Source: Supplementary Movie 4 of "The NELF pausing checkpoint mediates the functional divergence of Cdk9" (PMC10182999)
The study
The authors deplete NELF in Drosophila cells, inhibit Cdk9 with the drug Flavopiridol, and measure Pol II genome-wide by sequencing and at a single gene by live imaging.

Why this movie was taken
It is one of four conditions (control Luciferase RNAi or NELF-D RNAi, each with or without drug); this one is NELF-D RNAi + 500 nM Flavopiridol (over 15 min treatment). Tissue: dissected third-instar larval salivary gland, with giant polytene chromosomes. Green (inferred from the channels): Rpb9-paGFP, a Pol II subunit fused to photoactivatable GFP. Magenta (inferred): mCherry-LacI, bound to a LacO array beside an uninduced Hsp70 transgene, marking the locus. A 2-photon laser activates paGFP only at the locus, for about 2–3 s, between the -15 s frame and time 0. Single panel; z-stacks (6–11 slices), analysed as maximum projections, every 15 s. Printed clock -15 to 450 s. Scale bar 5 µm.

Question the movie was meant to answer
How does the green signal at the marked locus behave over time after local photoactivation in this condition?

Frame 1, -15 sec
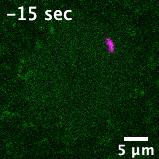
This salivary gland nucleus carries polytene chromosomes, in which a thousand or more aligned DNA copies turn one gene into a visible band. mCherry-LacI bound to the LacO array marks the site beside the Hsp70 transgene as a single compact, elongated spot about 3 µm long, as expected if the arrays lie in register across the chromosome.

From other work, uninduced Hsp70 holds Pol II that has initiated and then paused some 20–60 nucleotides downstream. NELF and DSIF stabilise the pause, and Cdk9, the P-TEFb kinase, phosphorylates them and Pol II to allow productive elongation. Here NELF-D is knocked down and Flavopiridol blocks Cdk9, so both the pause stabiliser and the release signal are compromised. The experiment asks whether polymerase at the promoter still stays put or turns over, by termination or by some Cdk9-independent escape.

Pol II at the locus is still unlabelled: Rpb9-paGFP shows no focus at the LacI spot, only dim nuclear haze and weak patches elsewhere, probably autofluorescence or slight unintended activation. This darkness does not mean the gene is empty, because unactivated paGFP barely fluoresces. It gives the baseline for the pulse, after which signal loss will mainly report departure of the polymerases activated there.

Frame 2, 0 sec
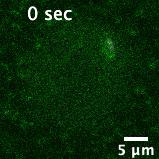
The pulse has made a local pool of Pol II visible: Rpb9-paGFP now forms a modest focus about 4.8 µm long and 2.7 µm wide. It has two similar maxima, one over the LacI spot and one about 2.5 µm away, just past the end nearer the nuclear centre. The second could be polymerase on a Hsp70 transgene lying beside the LacO array, polymerase on neighbouring chromatin caught by the pulse, or just the shape of the activated volume.

The focus probably mixes two populations. Free polymerase should diffuse out of a micron-sized volume within seconds, and the brighter nucleoplasm, strongest around the locus but raised across the nucleus and not in the cytoplasm, suggests some already has. What remains concentrated is probably enriched in Pol II held on DNA, so some polymerase apparently still occupies the site despite NELF-D knockdown and Cdk9 inhibition. One time point cannot tell paused from briefly bound molecules; the decay from here will.

The LacI spot has dimmed to about a quarter, most likely because the pulse bleached mCherry rather than because LacI left the array.

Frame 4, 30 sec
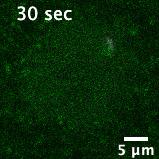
A first share of the activated Pol II has left the locus, and the larger share stays. The Rpb9-paGFP signal over the LacI spot drops by about a third by 15 s and then holds at 30 s; the part past the end of the spot falls similarly and is still visible. LacI keeps about the same brightness, so loss of focus is an unlikely cause. The haze across the nucleus barely falls, which argues against heavy bleaching by imaging.

The quick step suggests that roughly a third of the first focus was free or only briefly bound polymerase, which would disperse into a nucleus large enough to dilute it below detection. Run-through transcription fits this step poorly: at roughly 1–2 kb/min, Pol II would cover only a few hundred bases in 15 s and still sit inside this spot. Very early termination without NELF could contribute, but diffusion alone could look similar. The remainder is well above the haze and is probably Pol II still engaged on DNA at or near the promoter.

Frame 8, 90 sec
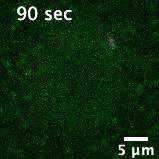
The activated Pol II at the locus is now slipping away more slowly than in the first step. From 45 to 90 s the Rpb9-paGFP signal over the LacI spot weakens gently and still stands clearly above the nuclear haze, at a little over half its first strength by 75–90 s. The part past the end of the spot has fallen to just under half. Free polymerase should have dispersed long before this, so the lingering signal was probably bound to DNA for a minute or more.

From other work, paused Pol II at uninduced Hsp70 usually lasts minutes, and blocking Cdk9 tends to prolong it. A gradual loss without NELF could be early termination, with departing molecules replaced, if at all, by unactivated, dark ones. It could also be slow entry into the gene: in fission yeast, which has a pause-like buildup but no NELF-type block, Pol II still leaves the promoter region when Cdk9 is inhibited, at a much reduced speed (PMC5803247). Bleaching could add to the loss, and this movie alone cannot separate these.

LacI holds its brightness and has shifted by only about half a micron, so the locus remains in view. The flickering patches lie mostly around the nuclear haze, probably cytoplasmic autofluorescence rather than Pol II at other genes.

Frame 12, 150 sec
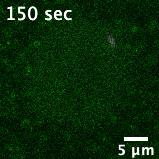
Pol II at the locus is down to about half its first signal over the LacI spot and about a third past its end, and both are still falling slowly. From 105 to 150 s a small Rpb9-paGFP focus remains over LacI, clearly above the nuclear haze; the part past the end is now faint. LacI keeps its shape and brightness, so the locus is still in view.

Part of the activated polymerase has therefore probably stayed bound for two minutes, although some LacI signal carried into the Rpb9 channel by video compression may enlarge this remainder. Optical bleed-through is unlikely to explain it, because the far brighter LacI spot gave almost no such signal before the pulse. New polymerase may also be loading unseen, since the activated molecules are diluted among dark ones. The haze shows no clear fall over this minute, which argues weakly against heavy ongoing bleaching, though part of it is background.

By now an elongating Pol II could have crossed the roughly 2.4-kb Hsp70 unit, so timing alone no longer excludes run-through for the slower loss. Early termination and slow, Cdk9-independent entry into the gene both fit, and nothing here favours one.

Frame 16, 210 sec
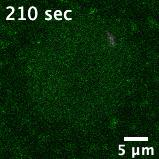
Pol II past the end of the LacI spot has now faded nearly into the nuclear haze, while the signal over LacI holds: from 165 to 210 s it stays at about half its first strength. LacI keeps its shape and rough brightness, so the array is still in view.

The site therefore seems to carry two behaviours after the first quick loss, one pool leaving with a half-time of roughly a minute and a remainder changing little. That remainder matches the outline of LacI. It may be polymerase held at the promoter for minutes, inflated by some LacI signal in the same channel, or a product of the pulse acting on mCherry. Local reuse of departing polymerase could also hold a signal steady: in other work, strongly heat-shocked Hsp70 loci on polytene chromosomes can retain and recycle Pol II. An uninduced gene with Cdk9 blocked would not be expected to build such a pool.

The haze stays roughly steady, and the brighter patches lie mainly at or beyond its edge, away from the locus, so they do not suggest Pol II moving to another gene.

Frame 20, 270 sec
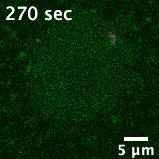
Pol II at the locus shows no clear change: from 225 to 270 s a small Rpb9-paGFP focus persists over the LacI spot at about half its first strength, and little remains past its end.

The longer wait does not rule out stable pausing. If bound polymerases had a half-life of about five minutes, in the range reported for stable pausing at some Drosophila genes, roughly half of them would still be there now, and a remainder of this kind is seen. How much of it is polymerase is uncertain, because it follows the LacI outline closely and some LacI signal may be mixed in by compression. A minutes-long bound fraction is therefore possible but cannot be sized here.

A small round patch brightens by 255–270 s at the nuclear edge opposite the locus, some 18 µm away. Patches like it lay around this edge even before the pulse, so it is probably an autofluorescent cytoplasmic granule; Pol II gathering at another gene is unlikely, because the activated molecules are few and diluted through the nucleus.

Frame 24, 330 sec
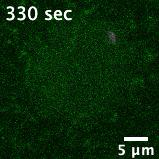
Pol II at the locus shows no clear change: from 285 to 330 s the small Rpb9-paGFP focus over the LacI spot persists at a little under half its first strength, while the part past its end stays near the haze.

LacI changes in the other direction. Its spot keeps its compact shape and is about a third brighter than just after the pulse, which regains only about a tenth of the loss. This fits slow replacement of bleached LacI by fresh molecules, consistent with the tight operator binding known from other work, though a small shift in focus could contribute. Most bleached LacI has thus not been visibly replaced in over five minutes, while a large part of the activated Pol II has left the same place.

The round patch at the far nuclear edge stays visible through 330 s, somewhat weaker than at its brightest. It sits at the edge among other patches of the same kind, so a cytoplasmic granule remains more likely than Pol II building up at another gene.

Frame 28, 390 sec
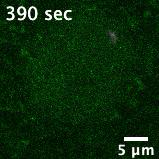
Pol II at the locus shows no clear change: from 345 to 390 s a weak Rpb9-paGFP focus remains over the LacI spot, at a little under half its first strength and close to the haze in single frames. The patches around the nuclear edge brighten and dim between frames without building up, so they give no sign of polymerase gathering elsewhere.

The LacI spot also speaks to the state of the chromosome. It stays compact, about 2.5 µm long as before, and only shifts slowly as the whole nucleus moves in the same direction, with no sign that the neighbouring chromatin is loosening or spreading. In other work, heat-shocked Hsp70 loci decondense into puffs within minutes, so dissection and the laser pulse have probably not set off strong induction. The loss of Pol II therefore more likely reflects turnover at an uninduced promoter. This is weak evidence, because the LacO array only flanks the gene, and blocking Cdk9 could itself limit puffing.

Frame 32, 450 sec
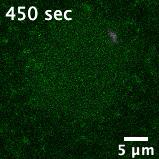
Pol II at the locus shows no clear change to the end of the recording: from 405 to 450 s a weak Rpb9-paGFP focus still coincides with the LacI spot, at a little over 40% of its first strength, and almost none is left past its end.

Over the whole movie, about a third of the signal left by 15 s, the pool past the end of LacI drained with a half-time near one minute, and a remainder over LacI outlasted the recording. Blocking Cdk9 therefore did not keep most of the activated Pol II here for minutes once NELF-D was knocked down. The slower loss may reflect promoter-proximal termination, for which Integrator, known to terminate paused Pol II (PMC11062913), is a plausible but untested agent. It may equally reflect slow entry into the gene without the NELF block, as in fission yeast with Cdk9 inhibited (PMC5803247). The movie does not report RNA or polymerase position, so it cannot choose.

Two limits remain. Without NELF the promoter may have held little engaged Pol II at the start, making free polymerase a large share of the focus. The lasting remainder also follows the LacI outline, so part of it may not be polymerase.

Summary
In Drosophila, uninduced Hsp70 normally holds Pol II just downstream of its promoter, with NELF stabilising the pause and Cdk9 permitting release. Here NELF-D is knocked down and Cdk9 is inhibited. Before the pulse (-15 s), LacI marked the locus and Pol II was essentially dark. At 0 s a modest focus of activated Rpb9-paGFP, about 4.8 µm long, covered LacI and reached past one end. About a third of the signal over LacI was gone by 15 s, faster than elongation could carry Pol II off the gene, so this share was probably free or briefly bound. The part past the end then drained with a half-time near one minute and was close to the haze by 165–210 s. Over LacI the signal eased to about half by 105–150 s and to a little over 40% by 450 s. The slower loss suggests binding for a minute or more, ended by early termination or by slow entry into the gene, with unactivated Pol II possibly reloading unseen. LacI dimmed to about a quarter at the pulse, stayed compact, and moved about 2 µm as the nucleus drifted.

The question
The Rpb9-paGFP signal falls in a quick step, then declines slowly to a weak, lasting remainder. The 0 and 15 s frames show the step, 30–150 s the slower decline, and 165–450 s the remainder over LacI. The size of that remainder as real polymerase is uncertain: it has the outline of LacI, and allowing for mixing of the two channels by compression it could be as little as about a tenth of the first signal.

The other three movies, one nucleus each, show a different start. By 15 s the signal over LacI is still about as strong as at 0 s in control RNAi, 97% in NELF-D RNAi alone, and 93% in control RNAi with drug, against 65% here. The focus here is also the weakest as displayed. This suggests less firmly held Pol II when NELF-D is depleted and Cdk9 blocked, though free polymerase would also weigh more in a weak focus. The later decline is not special to this condition: with drug alone the signal is down to about half by 225–255 s too. Display scaling may differ between movies, and replicate nuclei are needed to assign the loss to NELF depletion.

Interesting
First, LacI recovers slowly after dimming at the pulse, by about a third of its post-pulse brightness, which is only about a tenth of the loss. The NELF-D RNAi nucleus without drug roughly doubles its post-pulse LacI signal, so exchange or focus differs between nuclei. I am fairly sure of the rise and less sure of the cause. Bleaching mCherry alone and varying the imaging dose would test it.

Second, activated Pol II past the end of LacI drains in minutes, while the signal over LacI persists. This may separate mobile from held polymerase, or polymerase on neighbouring chromatin from that at the gene, or the lasting part may come partly from mCherry altered by the pulse. Confidence is low. Labelling the transgene DNA, shifting the activation volume, and repeating the pulse without paGFP would separate these.

Third, the nuclear interior brightens by roughly a tenth at the pulse and stays up to 450 s, while the nearby cytoplasm does not brighten. Activated Pol II probably persists, mixed through the nucleus, which argues against bleaching or degradation as the main cause of loss. Confidence is moderate, because there is only one frame before the pulse and imaging itself may activate some paGFP. Summed nuclear intensity over time, with unactivated and nonbinding paGFP controls, would test it.

